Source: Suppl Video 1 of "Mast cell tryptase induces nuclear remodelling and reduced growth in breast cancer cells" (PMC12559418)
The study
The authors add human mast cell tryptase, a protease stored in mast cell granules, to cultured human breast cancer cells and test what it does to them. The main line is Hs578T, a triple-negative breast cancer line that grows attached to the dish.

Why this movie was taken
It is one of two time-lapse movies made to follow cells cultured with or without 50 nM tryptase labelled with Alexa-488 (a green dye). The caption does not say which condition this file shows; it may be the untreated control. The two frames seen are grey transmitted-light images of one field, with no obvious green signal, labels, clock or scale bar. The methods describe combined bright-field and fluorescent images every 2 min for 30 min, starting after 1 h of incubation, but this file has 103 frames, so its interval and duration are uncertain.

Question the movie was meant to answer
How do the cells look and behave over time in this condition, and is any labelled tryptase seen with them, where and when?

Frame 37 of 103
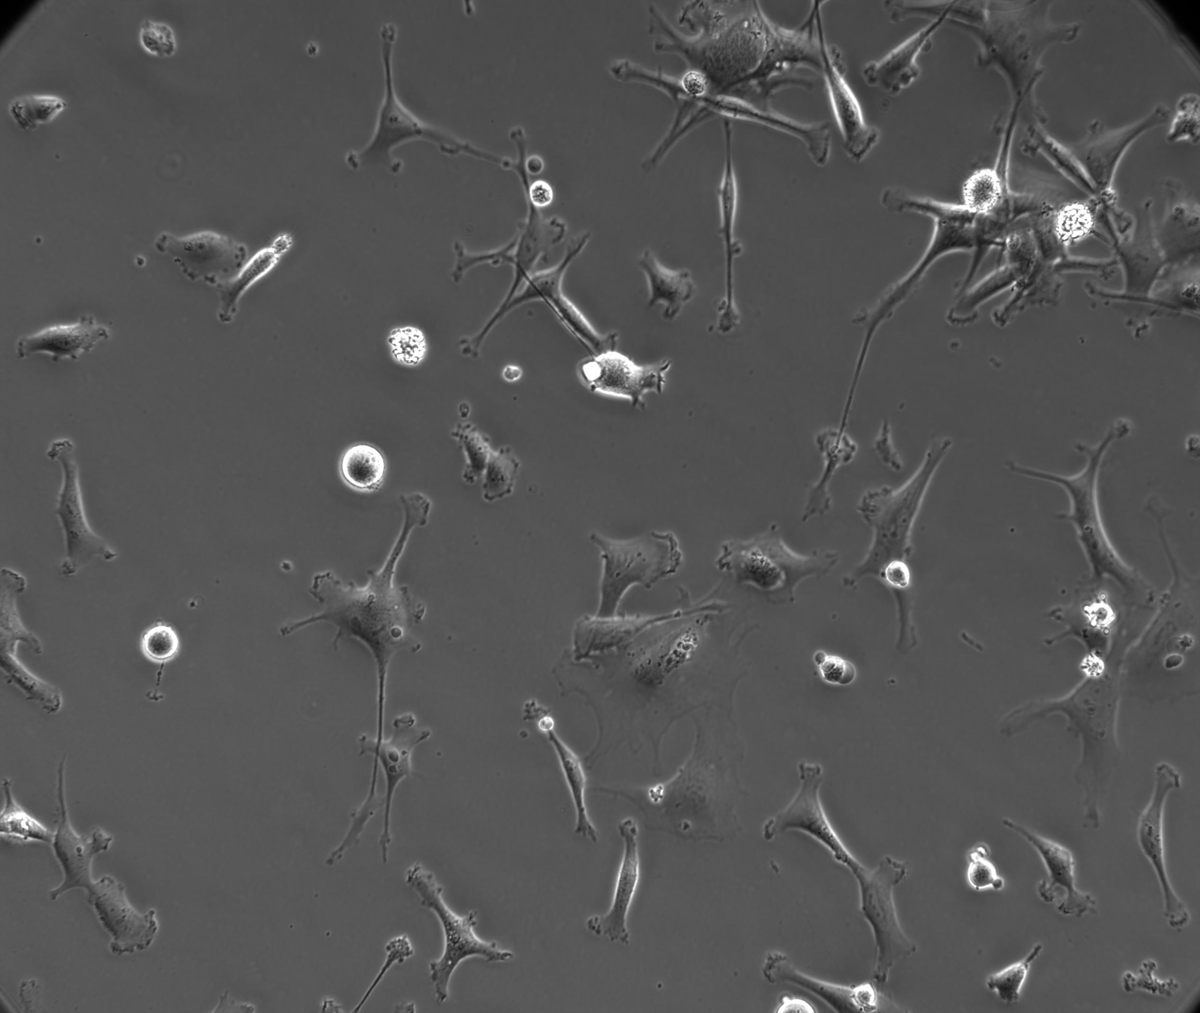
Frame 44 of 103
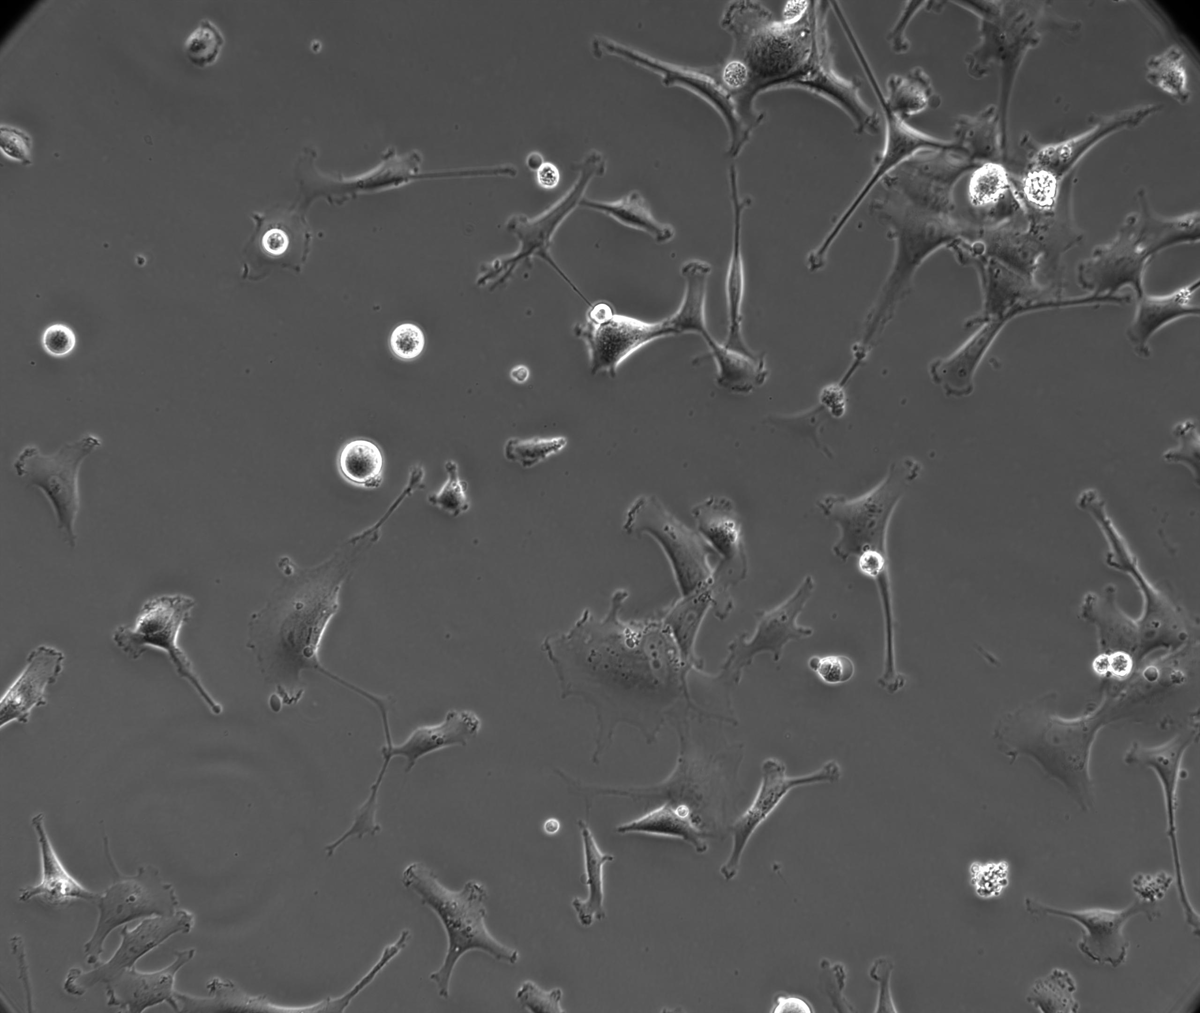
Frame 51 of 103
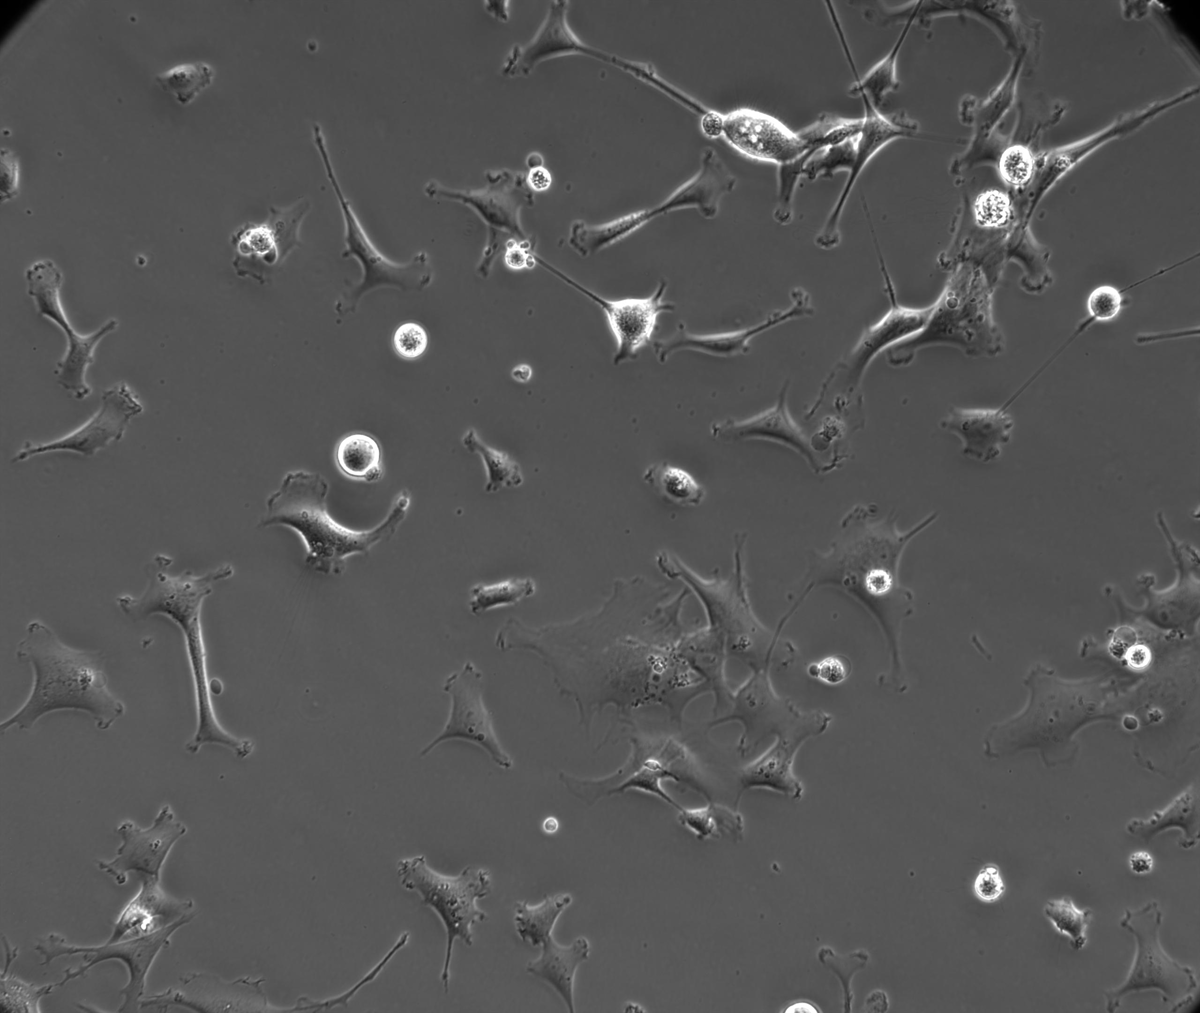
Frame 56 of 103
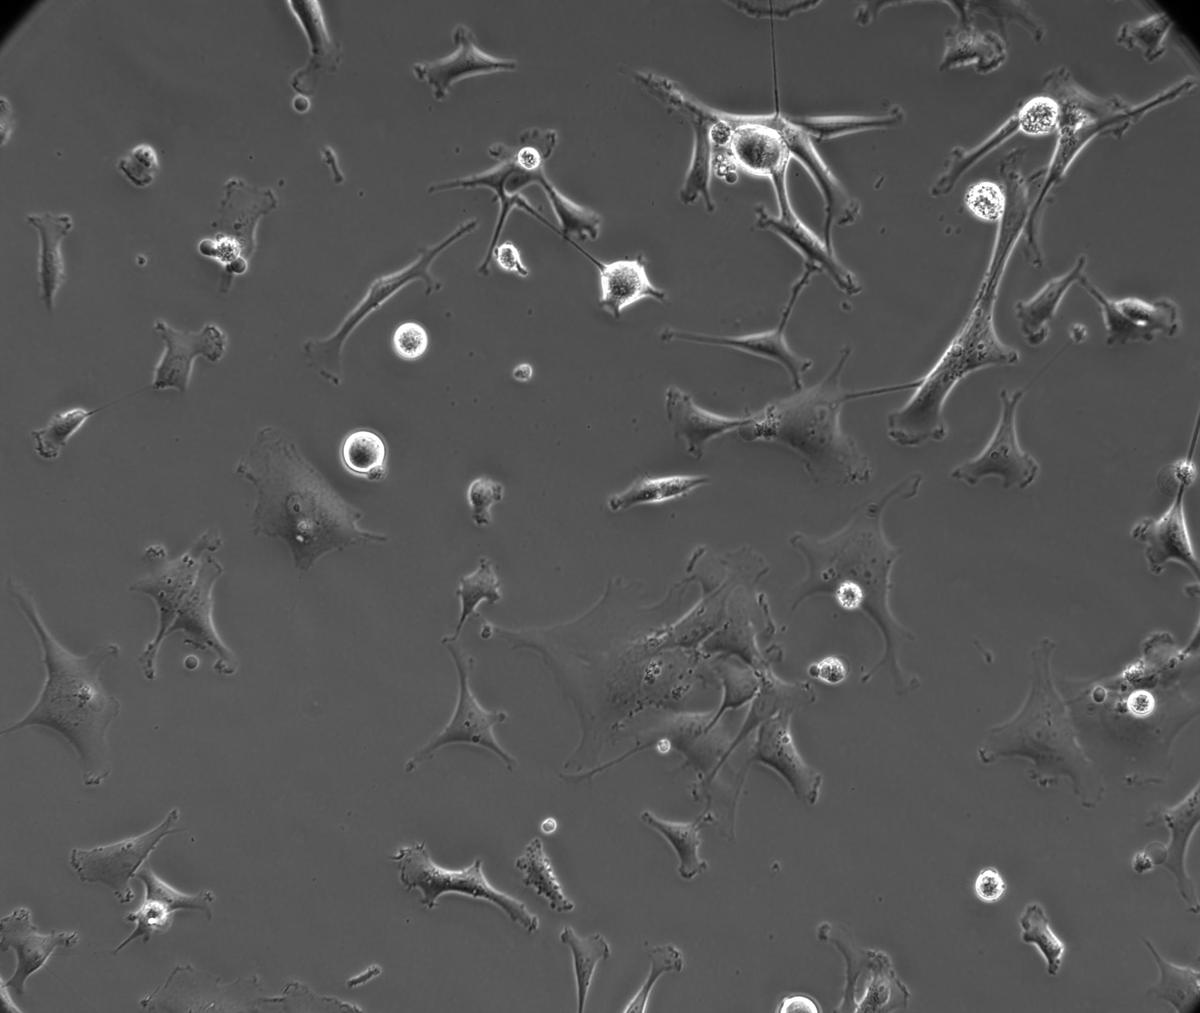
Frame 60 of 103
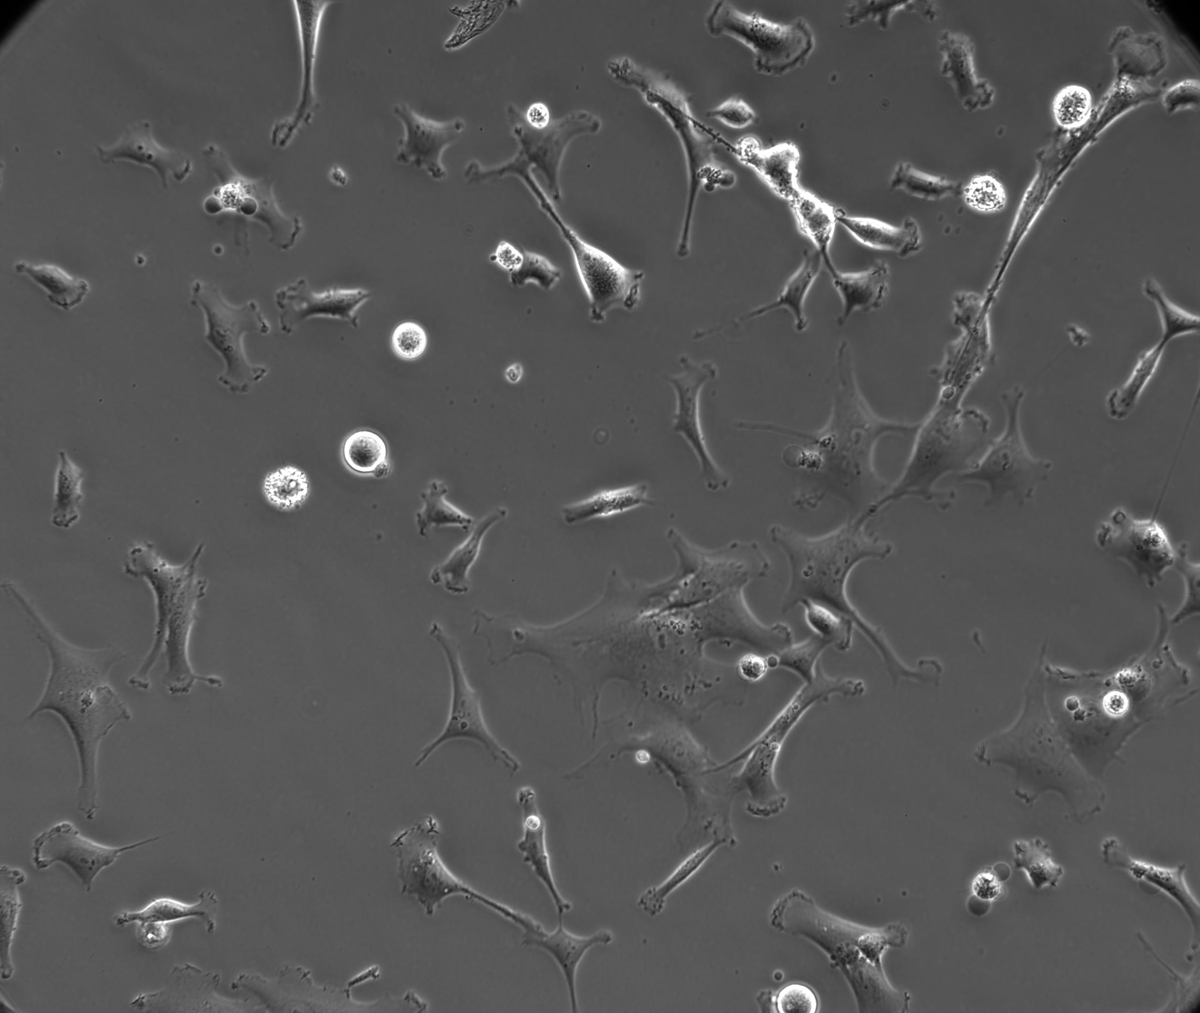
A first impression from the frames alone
A cell stays contracted for most of about 60 frames, cycling between round and angular, then respreads. Seen: a bright, thick cell at almost the same site is round, spiky, teardrop-shaped or angular in most sampled frames from 35 to 97, with no clear cleavage. It then darkens and flattens broadly by frames 100-103. The notes treat these as separate short contractions; together they suggest one long, reversible state. Known: RhoA/ROCK contractility can oscillate, and mitotic arrest can end in slippage without division. Inference: this could be a contractility oscillator on fixed anchors, mitotic slippage giving a tetraploid cell, or recovery from near-death (anastasis). It is a warning against scoring rounded cells as dead in a tryptase assay.

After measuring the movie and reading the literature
One cell stays bunched up, then spreads again
In what is probably the untreated culture, one flat breast cancer cell drew itself into a thick, spiky lump for about half of the movie, with no visible division or death, and then flattened again, with no regular rhythm detected.

The tests that would settle the cause, a DNA dye, a contractility reporter and a death sensor, cannot be run on this unlabelled movie, and the full event did not repeat in the other movie (0 of 3 bulky cells viewed). What follows is one well-tracked cell.

What is seen. A large, flat, dark cell in the upper centre is present from frame 1, joined on and off by a thin tether to a neighbour. At frames 22-25 it thickens and turns bright. It stays thick and ruffling to about frame 44, is compact and spiky to frame 95, then darkens and flattens. One body is visible throughout; neighbours that round and divide are separate. Median area is 2833 px when compact and, at frame 103, 6769 or 4466 px depending on the mask. The first reader was right to join the contractions into one reversible state, which begins before frame 35.

What is not. The outline shifts irregularly among rounder, angular and stretched shapes, but area varies only 9% in frames 49-95 and no period beats a random-drift null (p=0.14 and 0.77). That test reliably finds only a strong rhythm, so a weak one remains possible. The anchors are not fixed: spikes come and go and the cell drifts about 60 px.

What it may mean. Two dividing neighbours are smooth spheres for five to six frames before splitting. The target looks near-spherical only briefly and keeps extending protrusions. I favour a living, probably interphase cell in a long contracted, poorly spread state. Against this, its outline is smooth and convex, though oval, for six frames (61-66), and drug-arrested cells can contract for hours before flattening (PMC2705188), so slippage stays open. A dying small cell touches it soon after brightening starts and is left behind by frames 49-51; no cause is shown.

Other cells. Of three large contracting cells or groups viewed in Video 1, two flattened again, one after only a dozen frames, and one never did. In the labelled-tryptase movie, one cell relaxed partly, contracted again and broke up. Outcomes vary; no rate is claimed.

Source and literature. The paper uses the movies for tryptase uptake and reports contraction at population level. Its death assays use dyes and are not undermined. Interphase rounding is known (PMC10165398). What remains new is a single example in Hs578T, probably untreated: real, but of a known kind and of modest interest.

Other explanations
1. Mitotic arrest with slippage: about 0.16. For: no cleavage, about nine times the length of the 2 mitoses timed, respreads as one cell, convex outline at 61-66. Drug-arrested cells can contract for hours and then flatten (PMC2705188). Against: no drug known; gradual onset with about 20 elongated, ruffling frames; no sustained sphere. Nuclei cannot be counted; the round inclusions look like vesicles and were already there while contracted. 2. Near-death and recovery: about 0.06; no obvious blebbing or fragments, no death marker. 3. Response to a dying small cell: about 0.05; it touches from about frames 24-26 to 48, but brightening starts at 22-23 and contraction outlasts contact by about 45 frames. 4. Regular RhoA/ROCK oscillator: about 0.04; no rhythm found, limited power. 5. Cells taking turns or hidden division: about 0.02; not seen in any frame. Remainder: unlisted causes.

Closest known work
Nearest opened: PMC2705188 (passages): drug-treated cells contract vigorously for hours; E36 cells began to flatten after 4-8 h, in part independently of cell cycle. Same: long contraction, then flattening. Differs: nocodazole or taxol. PMC10165398 (passages): interphase HeLa cells round by actomyosin after enzymatic detachment, leave retraction fibres and can respread; differs: induced. PMC9084912 (passages): Hs578T migration time-lapse; no such state in the passages. PMC4807848 (passages): geometry of rounded cells. Abstract only: PMC4802415 (bistable Rac1/RhoA in MDA-MB-231), PMC5711930, PMC7215480 (slippage), PMC5655817 (anastasis). Left as new: one example in Hs578T without a known contractility drug.

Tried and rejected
First periodicity test missed a planted sine; replaced by a whitened band test with planted positives. Automatic long-track search broke the target's track at frames 35-76; its counts (25 and 57 tracks, many of them small round bodies) are not used as a rate. Nuclear counting is impossible in this phase contrast. Area in frames 96-102 discarded. Real time is inferred only: if a mitosis takes 45-90 min and spans 5-6 frames (n=2), a frame is about 8-18 min and the tight state roughly 6-15 h.

